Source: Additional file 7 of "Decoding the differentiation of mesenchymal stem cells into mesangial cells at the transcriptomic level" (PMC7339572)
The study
The authors grow human bone marrow-derived mesenchymal stem cells (MSC) for 7 days across a membrane from human mesangial cells (a kidney glomerulus cell type) injured with hydrogen peroxide. They sequence RNA from the MSC on days 1, 2, 3, 5 and 7 to follow gene expression over time.

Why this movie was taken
It is a functional test on living cells. Day 7 co-cultured MSC were replated in six-well plates and, after 24 h, put in Hanks' balanced salt solution and stimulated with 10 nmol/L angiotensin II, a vasoactive peptide. There is a single view by transmitted light (it looks like phase contrast; the method is not stated), and no fluorescent marker is described. White arrows were added by the authors. Images were recorded for 15 min; the frame interval, the time of angiotensin II addition relative to the first frame, and the scale are not given. MSC never co-cultured were the control; this view appears to be the co-cultured cells only.

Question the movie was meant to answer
Does the shape of co-cultured MSC change during angiotensin II treatment, and if so, where and how?

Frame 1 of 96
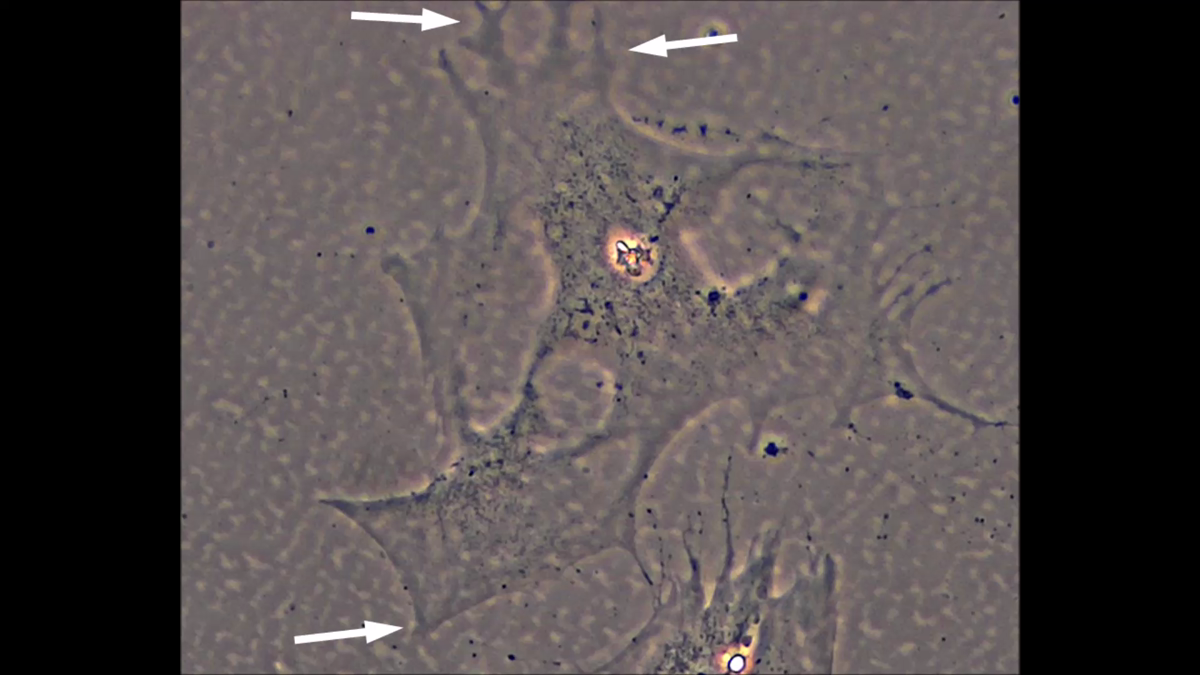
A mesenchymal stem cell that has spent a week beside injured mesangial cells lies spread thin across the dish, and the test is whether it now contracts as a mesangial cell would. In mesangial cells, angiotensin II acts mainly through the AT1 receptor: Gq signalling releases stored calcium, myosin light chain is phosphorylated, often with Rho kinase support, and actomyosin pulls on the focal adhesions. In the glomerulus that tension helps hold the capillary loops; on a rigid dish it should draw in the weakest-anchored edges.

The main cell, possibly overlapping a neighbour, already seems to carry resting tension, because its margins bow inward between pointed corners where adhesions probably hold it. Granules, probably organelles and vesicles, crowd its central body, while the outer lamella is thin and clear, and rounded gaps open between its arms. Slender branched fibres trail from the side arm and from the second cell below; they could be retraction fibres left by earlier withdrawal or exploratory protrusions. The refractile body over the centre could be a rounded cell or debris.

The authors' arrows single out the upper processes and a lower corner. One frame cannot show whether these are moving, or whether angiotensin II has already arrived.

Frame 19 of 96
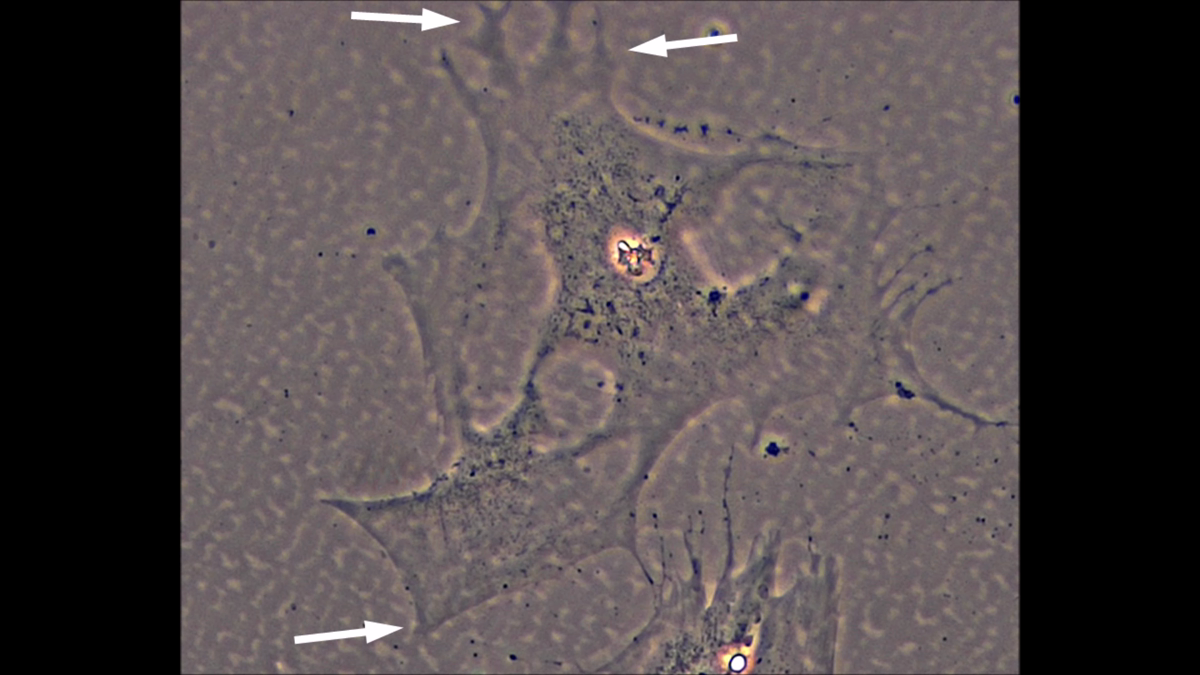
The cell is holding its shape, so any tension it generates is still balanced by its adhesions. Its inward-bowed margins, the rounded gaps between its arms and the lower corner marked by the authors stay essentially in place. The marked upper processes show at most slight changes, too small to call withdrawal. Granules in the central body shift slightly without gathering inward, as ordinary organelle movement would produce.

The recording is a set of still photographs, each held for several frames, and this is only the third. Evenly spaced over 15 min, they would put it at about 3 to 4 min, but the spacing is not given. In mesangial cells, angiotensin II raises calcium within seconds, but shape change commonly takes minutes; one study of human mesangial cells followed it from 3 to 20 min (PMC12482395). The peptide may therefore not have arrived, the response may be slow, or myosin may be pulling isometrically against firm adhesions, which this view cannot detect.

The slender fibres of the side arm and second cell largely persist, slightly favouring anchored retraction fibres over active exploration. The refractile body also stays put, so it is probably attached rather than floating.

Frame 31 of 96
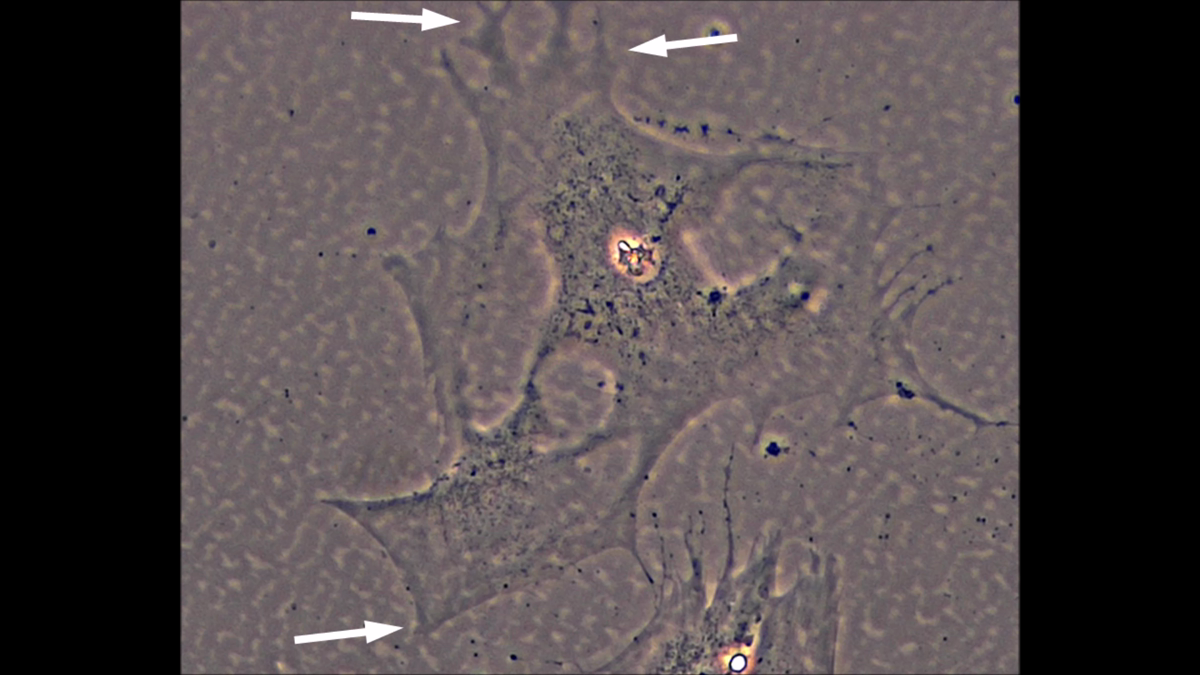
The cell still shows no overall contraction: its inward-bowed margins, the gaps between its arms and the marked lower corner keep their shape, and the granules of the central body only jostle locally. Adhesions at the corners must still be matching whatever pull actomyosin exerts.

The one visible change at the marked processes is in the upper one on the left, where a small sideways spur near its base, present at the start and fainter in the previous photograph, has filled in again. Coming and going like this suggests ordinary local ruffling more than cytoplasm bunching as an edge draws in, and it is not withdrawal of the arm.

This is the fourth photograph, at roughly 5 to 6 min if they were evenly spaced. That makes a fast, whole-cell shortening within the recorded period less likely, but a slow or purely local response remains open, especially since the time of angiotensin II addition is unknown.

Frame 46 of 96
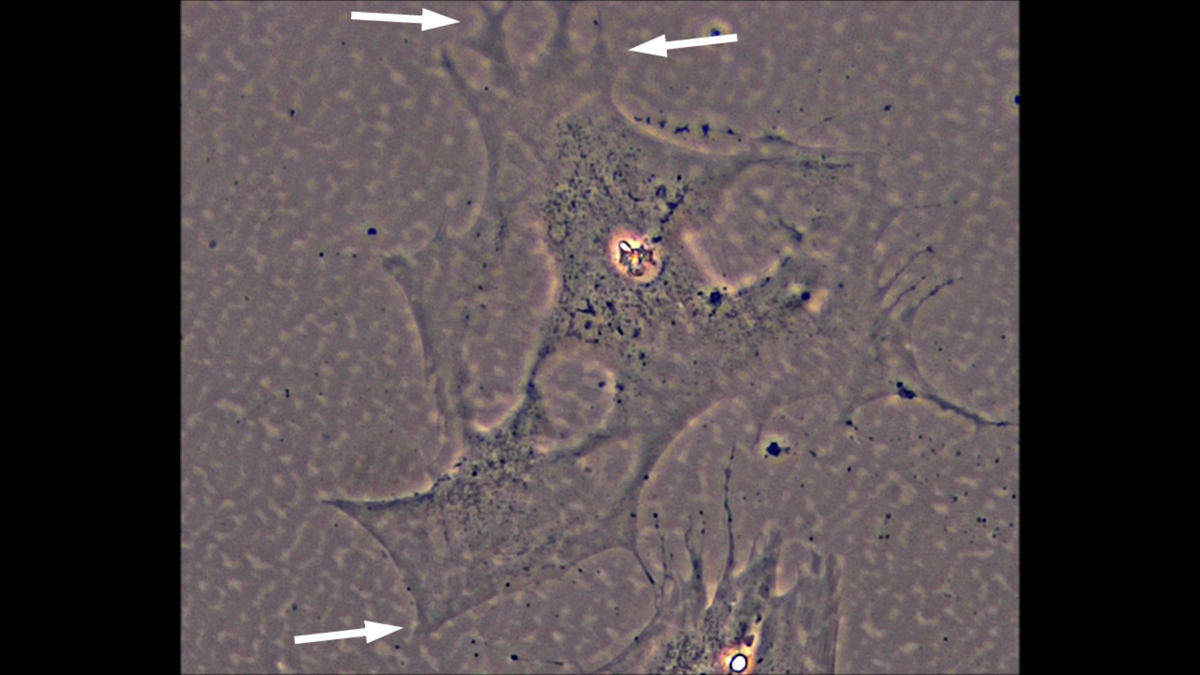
The cell still keeps its overall footprint. Its lower marked corner, inward-bowed margins and the rounded openings around its central body stay in register, and the narrow bridge to its lower lobe neither shortens nor thickens. The granules rearrange only locally, so there is no sign of cytoplasm being hauled toward the centre.

One small unmarked process on the lower margin, pointing toward the second cell beside a dark particle, is shortening slowly at its tip. A single weakly held tip can retreat this way in ordinary edge turnover. At the upper marked processes, the small spur on the left one persists but is fading, and the gap between the processes looks a little rounder and more sharply outlined. A thin sheet under tension between fixed adhesions would probably round up this way, but ordinary lamellar remodelling or slightly sharper focus would look the same, and neither process has clearly withdrawn.

This is the sixth photograph, at roughly 8 to 9 min if they were evenly spaced. Any angiotensin II effect so far is therefore local and weak, or mechanically hidden by firm adhesions; without the addition time or a control view, even this edge change cannot be assigned to the peptide.

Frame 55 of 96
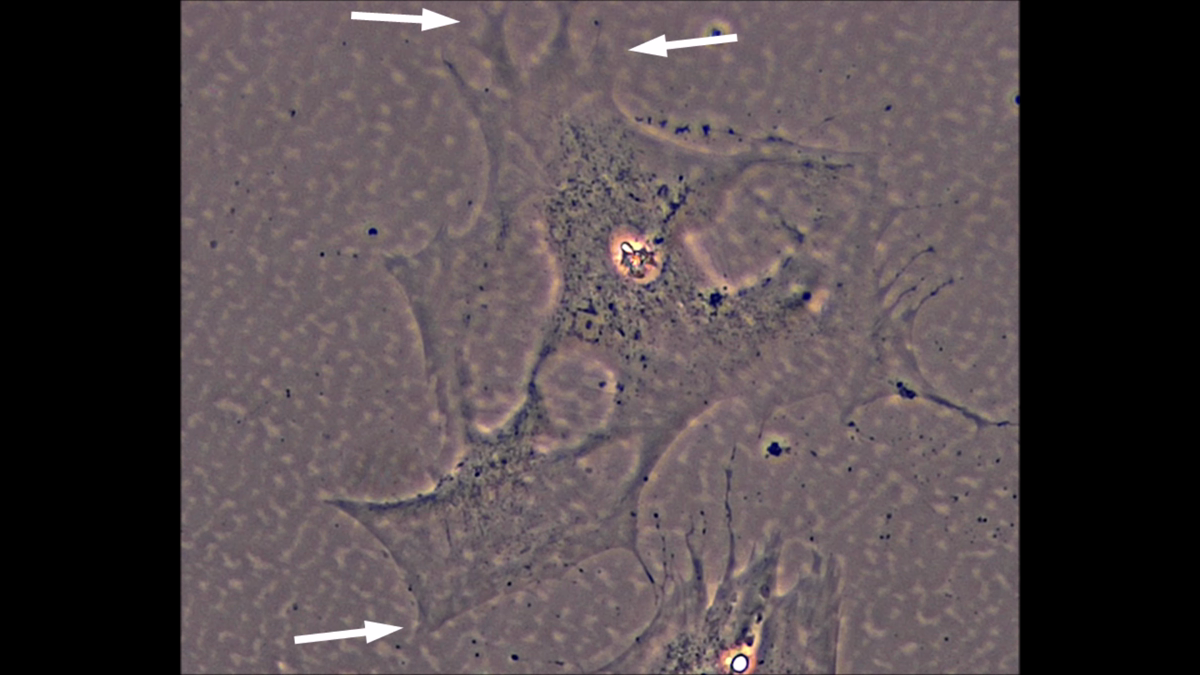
The cell now begins to draw in at several places at once, which fits a rise in tension better than ruffling at one edge. The right-hand marked process, which earlier closed off a small gap, has become so faint that the gap looks nearly open on that side, and the left process has largely lost its spur. The upper-left tip and the small process on the lower margin shorten, the marked lower corner fades at its point, and the upper edge of the lower lobe moves slightly inward.

The granular centre, almost stationary in earlier photographs, also starts to move: granules and the refractile body beside them shift together away from the upper arms. The distance is tiny, about 0.2% of the cell's length, but the bare dish and the second cell do not share it. The refractile body is therefore probably attached to the cell.

Actomyosin pulling against weak anchorage would produce this pattern; reduced actin assembly could thin the edges but would explain the shift of the centre less easily. The narrow bridge, round openings and side-arm fibres hold. This seventh photograph falls at roughly 10 to 11 min if they were evenly spaced, and the cause of the onset remains unproven.

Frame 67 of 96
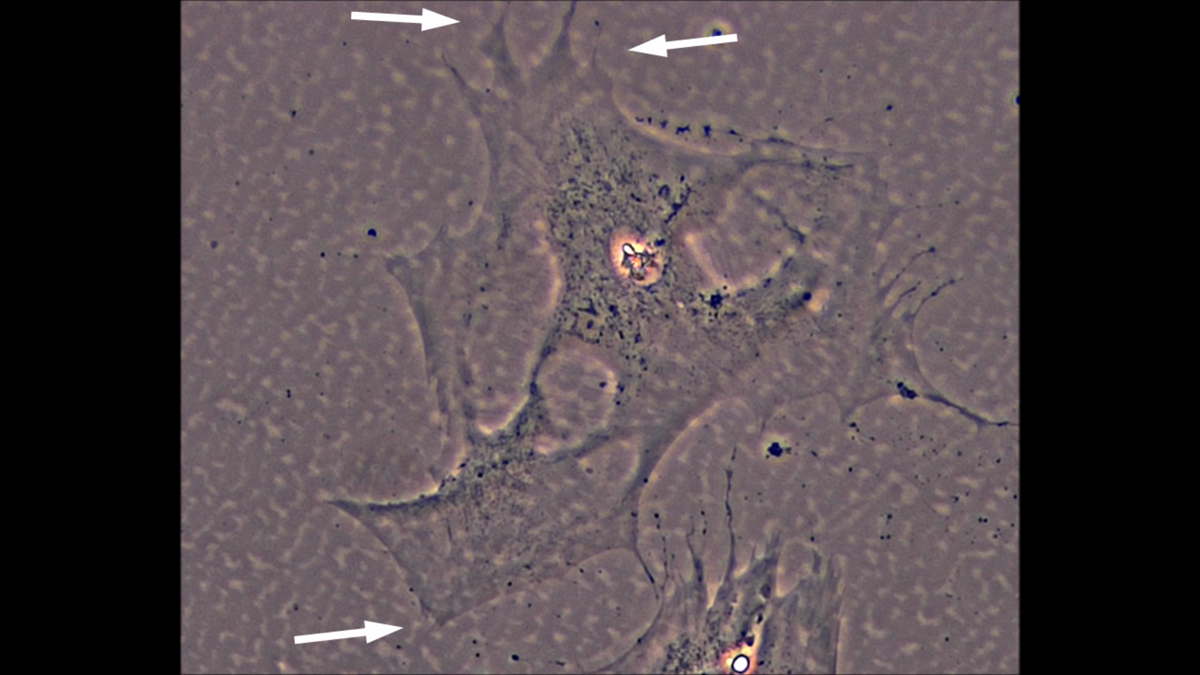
The cell's upper margin and lower corner are both withdrawing clearly now, which strengthens the case for contraction. Between the marked processes, the pale sheet that framed the rounded gaps has thinned away, leaving narrower, darker, tapering arms, and the right-hand marked process is reduced to a short, thin spike. At the opposite end the marked lower corner loses its point, and its edge steps back by about 3% of the cell's length, a retreat too large for focus to explain. The upper-left tip shrinks further too.

The granular centre continues its small shift away from the upper arms, and granules in the lower lobe move slightly inward from its edge. Lamella receding while its arms remain attached is what rising actomyosin tension would probably produce, as weakly anchored membrane yields before firm adhesions. Reduced actin assembly at the edge could look similar there.

The narrow bridge and large round openings barely change, and the second cell keeps its fibres, so retraction is mainly peripheral with a slight contraction of the interior. In this eighth photograph, at roughly 12 to 13 min if they were evenly spaced, the slow onset is compatible with angiotensin II but does not prove it.

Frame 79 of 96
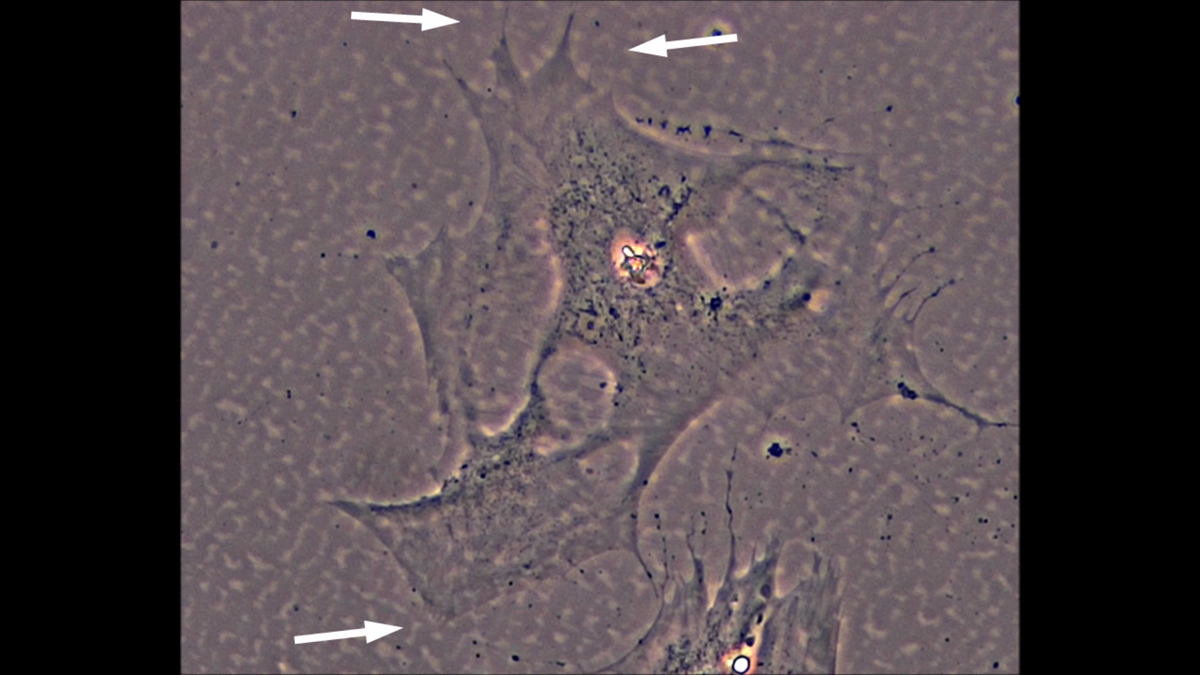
The cell is now pulling in the upper arms themselves, not just the sheet between them, so adhesions at some arm tips are probably giving way. The arm between the two marked processes, which ran out of view before, now ends in a tapered tip inside it. The right-hand marked process has all but gone, its remaining spike shrunk almost to its base. The left arm has narrowed to a fine tip, while its base looks darker, as if withdrawn cytoplasm is collecting there. The marked lower corner recedes further into a blunt edge fringed with short fine strands, probably retraction fibres still stuck to the dish. The unmarked upper-left tip and the small process on the lower margin have drawn in too.

Retraction at several ends of the cell fits a general rise in actomyosin tension, with release wherever anchorage is weakest. The granules and refractile body make their largest shift yet away from the upper arms, so the interior is moving with the edge, although the bridge and round openings hold their form. Adhesion turnover without extra tension remains possible but accounts less easily for that movement.

This ninth photograph, at roughly 13 to 15 min if they were evenly spaced, gives the strongest sign yet of contraction, though its link to angiotensin II still needs the control.

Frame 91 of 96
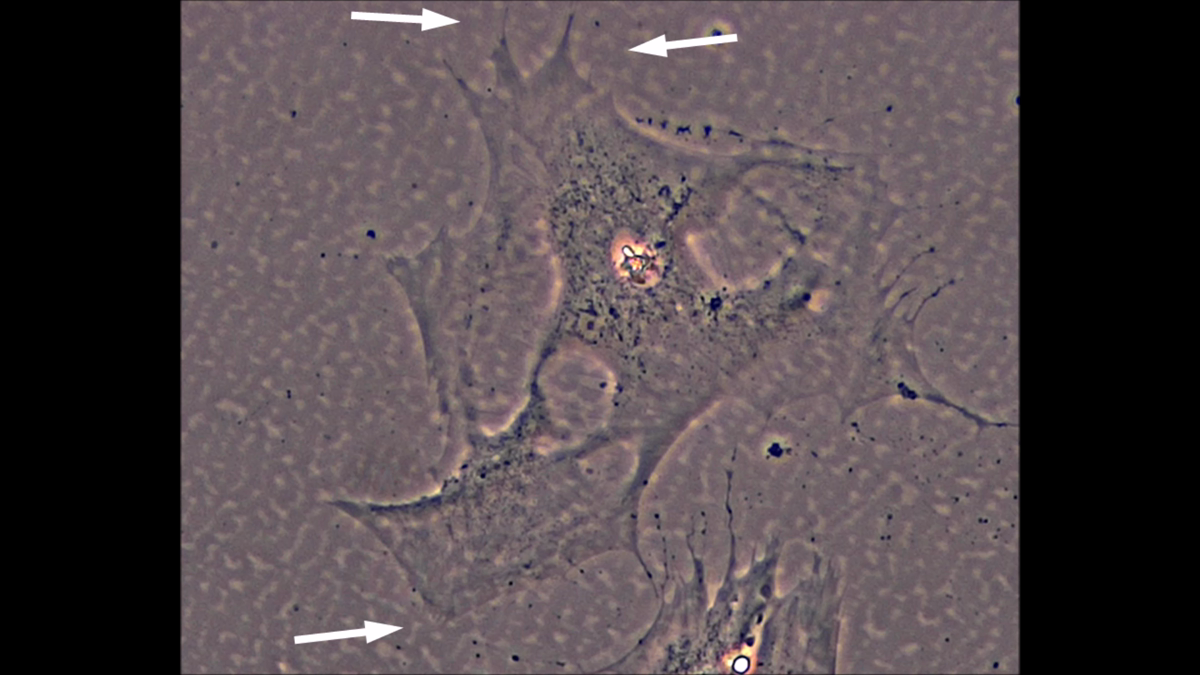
The cell cannot be followed further here, because the last photograph is simply held on screen. The upper arms, the blunted lower corner, the second cell's fibres and even the finest central granules are identical to those already seen. Living granules jostle between photographs, so their complete stillness shows that no new moment of the cell's life has been recorded.

The unchanged edge is therefore no evidence of a plateau, of pull and adhesion reaching a new balance, or of relaxation. The recorded change was still at its strongest when the series ended, so the response may have been unfinished.

What stands is retraction of the upper arms, the lower corner and some smaller unmarked tips, with a slight inward shift of the granular centre. Its size at the end of the recording is known, but its eventual extent and reversibility are not.

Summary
A spread stromal cell holds its shape by balancing actomyosin pull against focal adhesions. In mesangial cells, angiotensin II tips that balance through AT1 receptor, calcium and myosin activation; none of these steps is visible here. The movie is nine still photographs, each held for several frames, so order is certain but timing is not; even spacing over 15 min would put them a little under 2 min apart. Through the first six (frames 1 to 46) the co-cultured MSC kept its footprint, apart from slight upper-edge remodelling and slow shortening of one small tip on the lower margin. In the seventh (frame 55) several edges began to draw in together, and the granular centre began to shift. In the eighth (frame 67) the sheet between the upper arms had thinned away and the lower corner had lost its point. In the ninth (frame 79) the arms themselves had drawn in, so some tip adhesions had probably released. Frame 91 repeats that photograph, so no plateau is shown. The centre moved only slightly, by under 1% of the cell's length, but the bare dish and second cell did not share it. Edges yielding to tension fit this best, though reduced protrusion could contribute.

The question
Yes, the shape changes, modestly and mainly at the edge. The upper processes lose their connecting sheet: the right-hand marked one shrinks almost away, the left one narrows, and the unmarked arm between them shortens. The lower marked corner recedes to a blunt, fringed edge. An unmarked upper-left tip and a small process on the lower margin also withdraw, and the upper edge of the lower lobe moves slightly inward. Comparing frames 1 and 79 shows this best, with frames 55 and 67 giving the sequence. The side arm, narrow bridge and round openings hold, while granules shift slightly inward. The movie therefore answers whether and where clearly for this one cell, but how only partly: the retraction looks contractile, yet force and adhesion were not measured. It cannot attribute the change to angiotensin II or to co-culture, because the addition time and a matching control view are missing; cultured bone marrow MSC already express the AT1 receptor (PMC6854225), so cells never co-cultured might respond too.

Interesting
First, retraction is selective: the upper arms, lower corner and smaller tips yield while the side arm holds. Adhesion strength, rather than signal strength, may decide where the edge gives way. The pattern is clear; the cause is a guess. Paxillin or zyxin imaging with traction force microscopy would test it.

Second, edges at opposite ends and the granular centre start moving between the same two photographs, and the change is still growing in the last. One shared rise in tension would explain this better than separate local events. Confidence in the coincidence is fairly high, in the cause low, because the addition time is unknown. Calcium imaging with timed addition, longer recording, and losartan or a Rho kinase inhibitor would help.

Third, the second cell's fibres barely change while the main cell retracts. Co-cultured MSC may differ in receptor level or contractile machinery, or these fibres may simply be passive and well anchored. Even human mesangial cells from two suppliers differed in their contraction to angiotensin II (PMC12482395). Confidence is low, with only part of one cell in view. Many cells could be tracked, then stained for AT1 receptor and smooth muscle actin.

